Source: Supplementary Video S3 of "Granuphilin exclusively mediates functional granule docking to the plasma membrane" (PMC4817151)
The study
The authors compare insulin granules that carry granuphilin, a Rab27a-binding protein, with granules that lack it, in living mouse pancreatic beta cells, to test what granule docking at the plasma membrane does in exocytosis.

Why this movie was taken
It belongs to the single-cell release assay. The line was made from granuphilin-knockout mice; adenoviruses then supplied Insulin-Venus (granule cargo, green) and KuO-granuphilin (orange-fluorescent granuphilin, red). Cells in low-glucose buffer were depolarised with high potassium (60 mM KCl). TIRF microscopy shows only a thin layer next to the coverslip (about 100 nm penetration depth). The authors scored a flash of Venus as a fusion event. Three panels show the same field: two grey single channels, probably Insulin-Venus left and KuO-granuphilin middle (not labelled), and the colour merge right. The printed clock runs from 0 to about 90 s; original acquisition was every 103 ms. The moment of KCl addition and the scale bar length are not stated.

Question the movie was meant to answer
After depolarisation, which granules fuse, where and when, and do they carry granuphilin beforehand?

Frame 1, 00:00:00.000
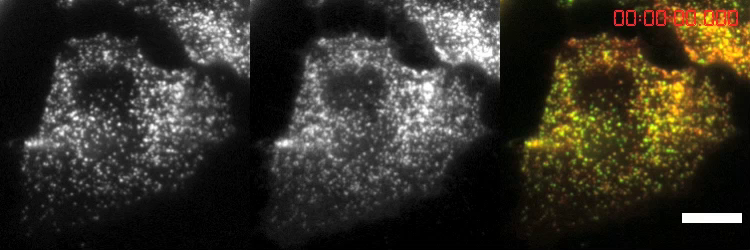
The beta cell holds a large stock of insulin granules at its base, probably still at rest, though the time of KCl addition is not given. Hundreds of Insulin-Venus puncta lie within the roughly 100 nm TIRF layer, close enough to include docked granules, but one frame cannot separate these from granules hovering nearby. Few occupy a rounded zone, perhaps where the nucleus or a lifted membrane excludes them.

In beta cells generally, granuphilin binds Rab27a on the granule and syntaxin-1a with Munc18-1 at the plasma membrane, tethering the granule while restraining fusion. Depolarisation opens voltage-gated calcium channels, and calcium entry triggers SNARE-driven fusion. Venus, dimmed in the acidic lumen, should flash as a fusion pore neutralises it, then fade as cargo leaves.

Because the endogenous protein is absent, KuO-granuphilin reports the only granuphilin here. Many puncta carry both labels, but their balance varies: some are Venus-rich with little detectable KuO, others KuO-rich, so the granule pool looks mixed. Crowding and the diffuse KuO signal, perhaps cytosolic or from deeper granules, make weakly labelled granules hard to classify, especially in the densely packed neighbouring cell. High potassium will test whether granules with or without granuphilin fuse, and when. No fusion can be judged yet.

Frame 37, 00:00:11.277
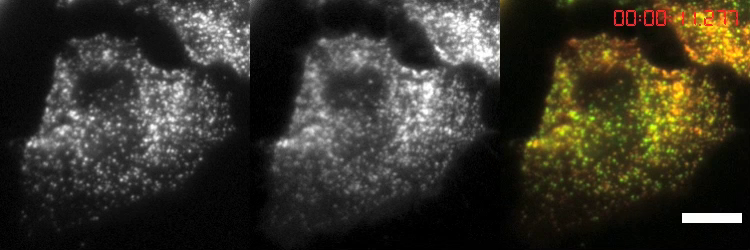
The beta cell starts to secrete: Insulin-Venus flashes at single sites, spreads as a cloud and fades within about a second, while KuO-granuphilin shows no matching cloud. That is what a fusion pore should give, as the acidic lumen is neutralised and cargo escapes into the narrow space between cell and glass. No spreading flash appears before about 3.4 s. The neighbouring cell then flashes and this cell follows at 3.7 s on the flank away from it, so a shared stimulus, presumably potassium, has probably reached both.

About nine spreading flashes follow by 11 s, including a pair near 8 s and a larger, merging burst at 11 s beside the sparse zone. Compact flashes join them: near 8 s two granules brighten sharply and are largely lost afterwards, one at the lower edge of the sparse zone and one in the outer flank. Both have little distinct KuO.

The haze on the far flank near 4 s is partly this released cargo, since Venus rises there with hardly any KuO change. Granules also soften in both labels over the first few seconds, which fits the cell base or focus shifting slightly. Most other granules stay in place.

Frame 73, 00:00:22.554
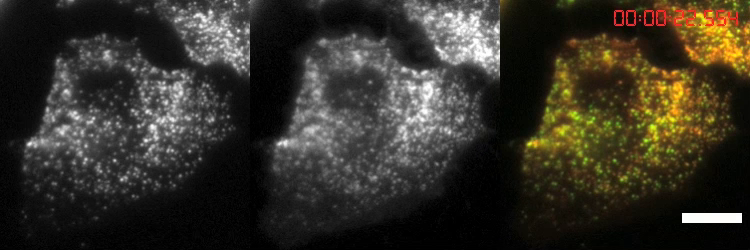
The beta cell keeps secreting, but less often than in the first 11 s. At about 13.5 s the brightest release so far opens at the lower part of the sparse zone: Venus flares, spreads over much of the zone within a frame or two and fades over about a second, with no KuO-granuphilin cloud. Few granules lie there, so fusion does not need a dense local stock. A weaker cloud near 14 s and another near 20 s on the flank away from the neighbouring cell bring the spreading flashes to about four. A compact flash at 18 s near the outer margin dims again without visible spread, so it is less certain.

Fusion therefore moves between sites rather than repeating at one spot, as expected if each flash is a separate granule discharging.

Most of the stock is untouched. The granule pattern stays well matched over these 11 s in both Venus and KuO, so most granules remain tethered or caged, and granules with strong and weak KuO both persist. In other work, stimulated fusion draws on both granuphilin-bound and granuphilin-free granules (PMC9988257), so a mixed surviving pool is expected.

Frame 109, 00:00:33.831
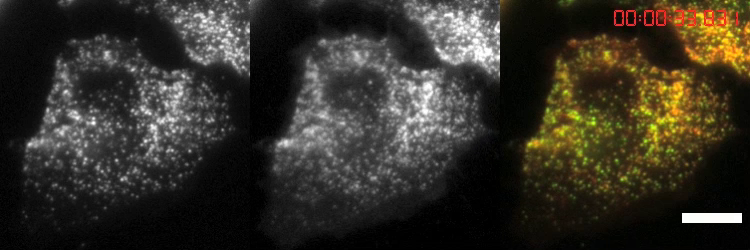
The beta cell goes on releasing insulin at a low rate, with about three spreading Venus flashes in 11 s. One opens at about 23 s on the flank away from the neighbour. At about 30 s a single granule just below the sparse zone brightens, spreads as a haze and is gone, with only weak KuO-granuphilin at its place, a clear case of fusion from a granule that was already visible. At about 32 s a larger cloud bursts from the upper part of the dense strand. None has a KuO cloud. The neighbouring cell also flashes in this interval. A bright compact flare at 27 s near the strand's upper end returns to its starting level without spreading, so it may be a granule moving in depth.

A few close-set granules at the edge of the sparse zone brighten from about 27 s and stay bright. Venus and KuO rise together there, which fits granules moving nearer the membrane rather than release.

Near the neighbouring cell, the upper end of the strand dims gradually in both labels. The membrane has probably lifted there, since fusion should remove Venus abruptly and from single sites. Most other granules hold their places, with granuphilin-rich and granuphilin-poor ones still present.

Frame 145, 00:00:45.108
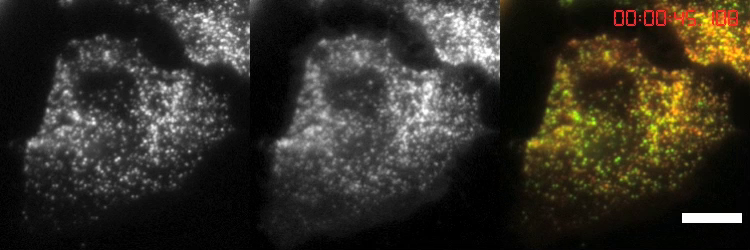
The beta cell still fuses granules here and there, with about four spreading Venus flashes in this interval. A faint cloud opens below the sparse zone near 35 s. At about 38 s two sites release almost together: a granule below the sparse zone that was visible beforehand, with moderate KuO-granuphilin, flares and spreads, and a fainter cloud appears at the lower dense strand. That granule loses most of its Venus, while its KuO falls only slightly. Near 43 s a further cloud opens at the edge of the strand. No KuO cloud accompanies any of them.

At 45 s a granule in the outer flank, with little matching KuO, flashes abruptly in Venus. It could be another fusion, but its fate lies beyond this interval.

The close-set granules beside the sparse zone stay bright, and a Venus-rich pair lower in the cell becomes brighter by about 35 s and remains so, with KuO rising too. Such lasting brightness fits granules near the membrane rather than release.

Diffuse KuO has grown slowly in the gap toward the neighbouring cell while Venus there is unchanged, so a thin edge carrying granuphilin but few granules is probably settling onto the coverslip.

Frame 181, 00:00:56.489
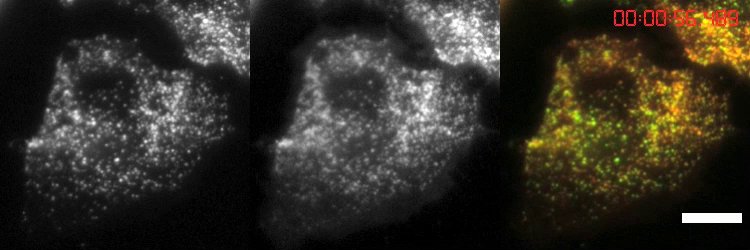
The beta cell is releasing insulin only rarely now. The granule that flashed at 45 s is dimmer in the very next frame than before the flash, and stays dim, so it most likely fused and emptied within about a third of a second. It had little distinct KuO-granuphilin. At 47 s a granule at the upper end of the dense strand, which carries some KuO, brightens for two frames and then drops to about half its earlier contrast. This is probably fusion too, though no wide cloud is seen and its KuO does not fall.

The clearest event comes at about 53 s, when Venus flares at the edge of the strand, beside the row of Venus-rich granules, and spreads before fading. No distinct granule was visible there before, so the cargo may have come from a newcomer or from one hidden by crowding.

The close-set granules at the other edge of the sparse zone and the Venus-rich pair lower in the cell stay bright, so brightness alone does not mean release. Diffuse KuO keeps growing in the gap toward the neighbour and along the lower margin, consistent with a thin cell edge at the coverslip.

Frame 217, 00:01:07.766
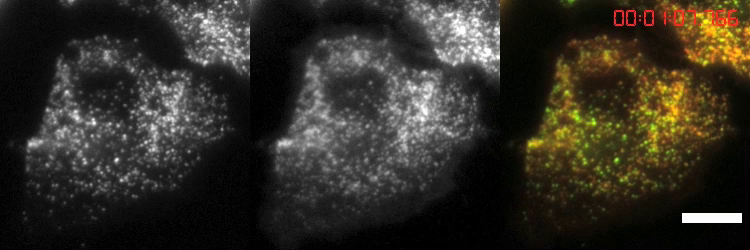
The beta cell has almost stopped releasing insulin: only one clear spreading Venus flash appears in these 11 s. At about 60 s a faint cloud opens low in the cell, near the lower granule margin, and fades within about a second without any KuO-granuphilin counterpart. It is dim and broad, so its source granule cannot be picked out. A few smaller flickers elsewhere do not spread and may be granules moving in depth.

The dense strand, its KuO-rich clusters and the curved row of granules toward the outer flank keep their arrangement. A Venus-rich, KuO-poor spot beside the strand and the Venus-rich pair lower in the cell stay bright throughout, with only small fluctuations, as granules held close to the membrane should.

A large stock therefore stays near the membrane while fusion has become rare, so being near the membrane is not enough for release. In other work, granuphilin holds syntaxins in their closed, fusion-incompetent form, and Munc13b promotes fusion of these docked granules (PMC10511056). Many remaining granules may be unprimed, or calcium entry may have declined; this movie reports neither.

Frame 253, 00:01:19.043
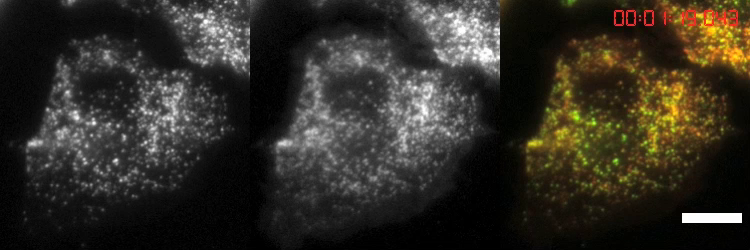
The beta cell keeps its basal granules largely in place for another 11 s and shows only two likely fusions. At about 74 s a small Venus flare with slight spread appears near the foot of the dense strand. At about 77 s a granule near the upper cell margin, which carries clear KuO-granuphilin, flashes for a frame and then loses most of its Venus, while its KuO falls only a little. That is the pattern expected when cargo leaves but some granuphilin stays behind on membrane or granule remnant, though nearby granules could also supply the KuO. The neighbouring cell has one similar event near 72 s.

The KuO-rich clusters in the strand and the row along the outer flank hold their pattern, so most granules remain tethered or caged rather than exchanging with deeper stock. The Venus-rich, KuO-poor spot beside the strand dims slowly, without a flash, which fits slight withdrawal from the membrane or bleaching better than emptying.

Diffuse KuO extends past the granules along the lower margin, where Venus is scarce. This is probably granuphilin in the cytosol or on the plasma membrane of a thin cell edge, so KuO signal alone does not identify a granule.

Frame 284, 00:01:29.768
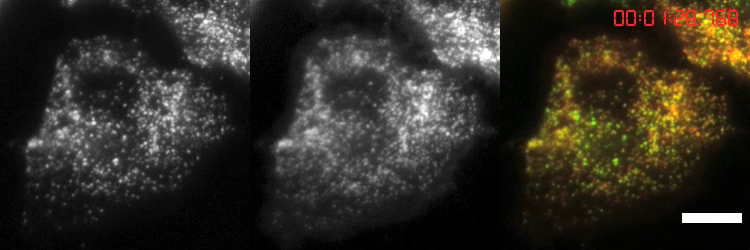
The beta cell ends the record at about 89 s with no further spreading Venus flash, so the release begun in the first seconds has faded out. A few single spots flicker for a frame, but they do not spread and most keep their signal, which fits granules jittering in the evanescent layer.

The KuO-granuphilin-rich clusters in the dense strand, the short row of KuO-rich, Venus-poor puncta at the outer flank and the Venus-rich granules below the sparse zone all keep their places. Granules of both classes therefore remain confined near the membrane, probably by tethers or cortical actin.

Granuphilin-poor granules also stay put, so granuphilin is probably not the only thing that holds a granule here. Exophilin-8, which in other work anchors granules in the actin cortex (PMC9988257), could do this.

A few dozen fusions at most have hardly dented the stock. The decline may mean that the readily releasable granules were used up, or that calcium channels inactivated; the movie cannot separate these, because neither calcium nor priming is reported.

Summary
Beta cells store insulin in granules near the plasma membrane. In other work, granuphilin links Rab27a on the granule to syntaxins, holding the granule there while restraining fusion; depolarisation admits calcium, which triggers SNARE-driven release. At 0 s this cell holds hundreds of Insulin-Venus granules in the TIRF layer, with widely varying KuO-granuphilin. From about 3.4 s the neighbour and then this cell begin to show Venus flashes that spread and fade within about a second, with no KuO cloud: fusion and cargo release. About nine spreading flashes occur here in the first 11 s, the brightest single one follows at 13.5 s, three or four come in each 11 s up to 45 s, then one or two, and none in the last 10 s. Compact flashes that end in loss of a granule add to these, so the exact total is uncertain. Meanwhile the strand's end near the neighbour dims in both labels, probably because the membrane lifts, and a KuO-bearing, granule-poor edge grows. At about 89 s most granules remain, so release used only a small part of the stock.

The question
Fusion is seen, mostly in the first 14 s, and it is scattered over the cell base, with several events in and around the sparse zone and beside the dense strand. The near-simultaneous start in two cells at 3.4 to 3.7 s suggests that potassium had arrived by then, although its addition is not marked. Granules that fused span the KuO range: those at 8 s and 30 s below the sparse zone had little, those at 38 s and 77 s had moderate to clear KuO. Compared with other granules of similar Venus contrast, the fused ones did not differ detectably in KuO, so the movie shows no clear preference for either class. Some clouds have no identifiable granule beforehand, which could mean newcomers or crowding. In other work both classes fuse, the granuphilin-positive ones with lower probability (PMC10511056); one crowded cell cannot test that. Frames are about 0.31 s apart, so shorter flashes can be missed.

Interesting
First, the fusion rate falls steeply while the visible stock stays large. I am fairly sure of the decline, unsure of the cause: used-up primed granules or falling calcium. Calcium imaging and a second depolarisation would separate these.

Second, a granule-poor edge with diffuse KuO brightens and advances slightly along the lower margin, while Venus there stays flat. The cell may be spreading, or granuphilin freed by fusion may be entering the plasma membrane or cytosol; in other work KuO-granuphilin diffuses along the membrane after fusion (PMC10511056). I am fairly sure of the change, unsure of the cause. A membrane dye and an inert cytosolic marker, with and without potassium, would help.

Third, where fused granules carried KuO, it fell on average by only about a fifth, while their Venus contrast roughly halved. Some granuphilin may remain at the site, or neighbouring granules may supply the signal. Confidence is low because of crowding. Isolated granules at the full acquisition rate would test it.

Fourth, granuphilin-poor, Venus-rich granules concentrate below the sparse zone, while granuphilin-rich ones favour the dense strand, and both are about equally stationary over 11 s. Another tether or an actin cage could hold the granuphilin-poor ones. I am moderately sure of the pattern; pulse-labelled cargo and loss of exophilin-8 would test the explanation.

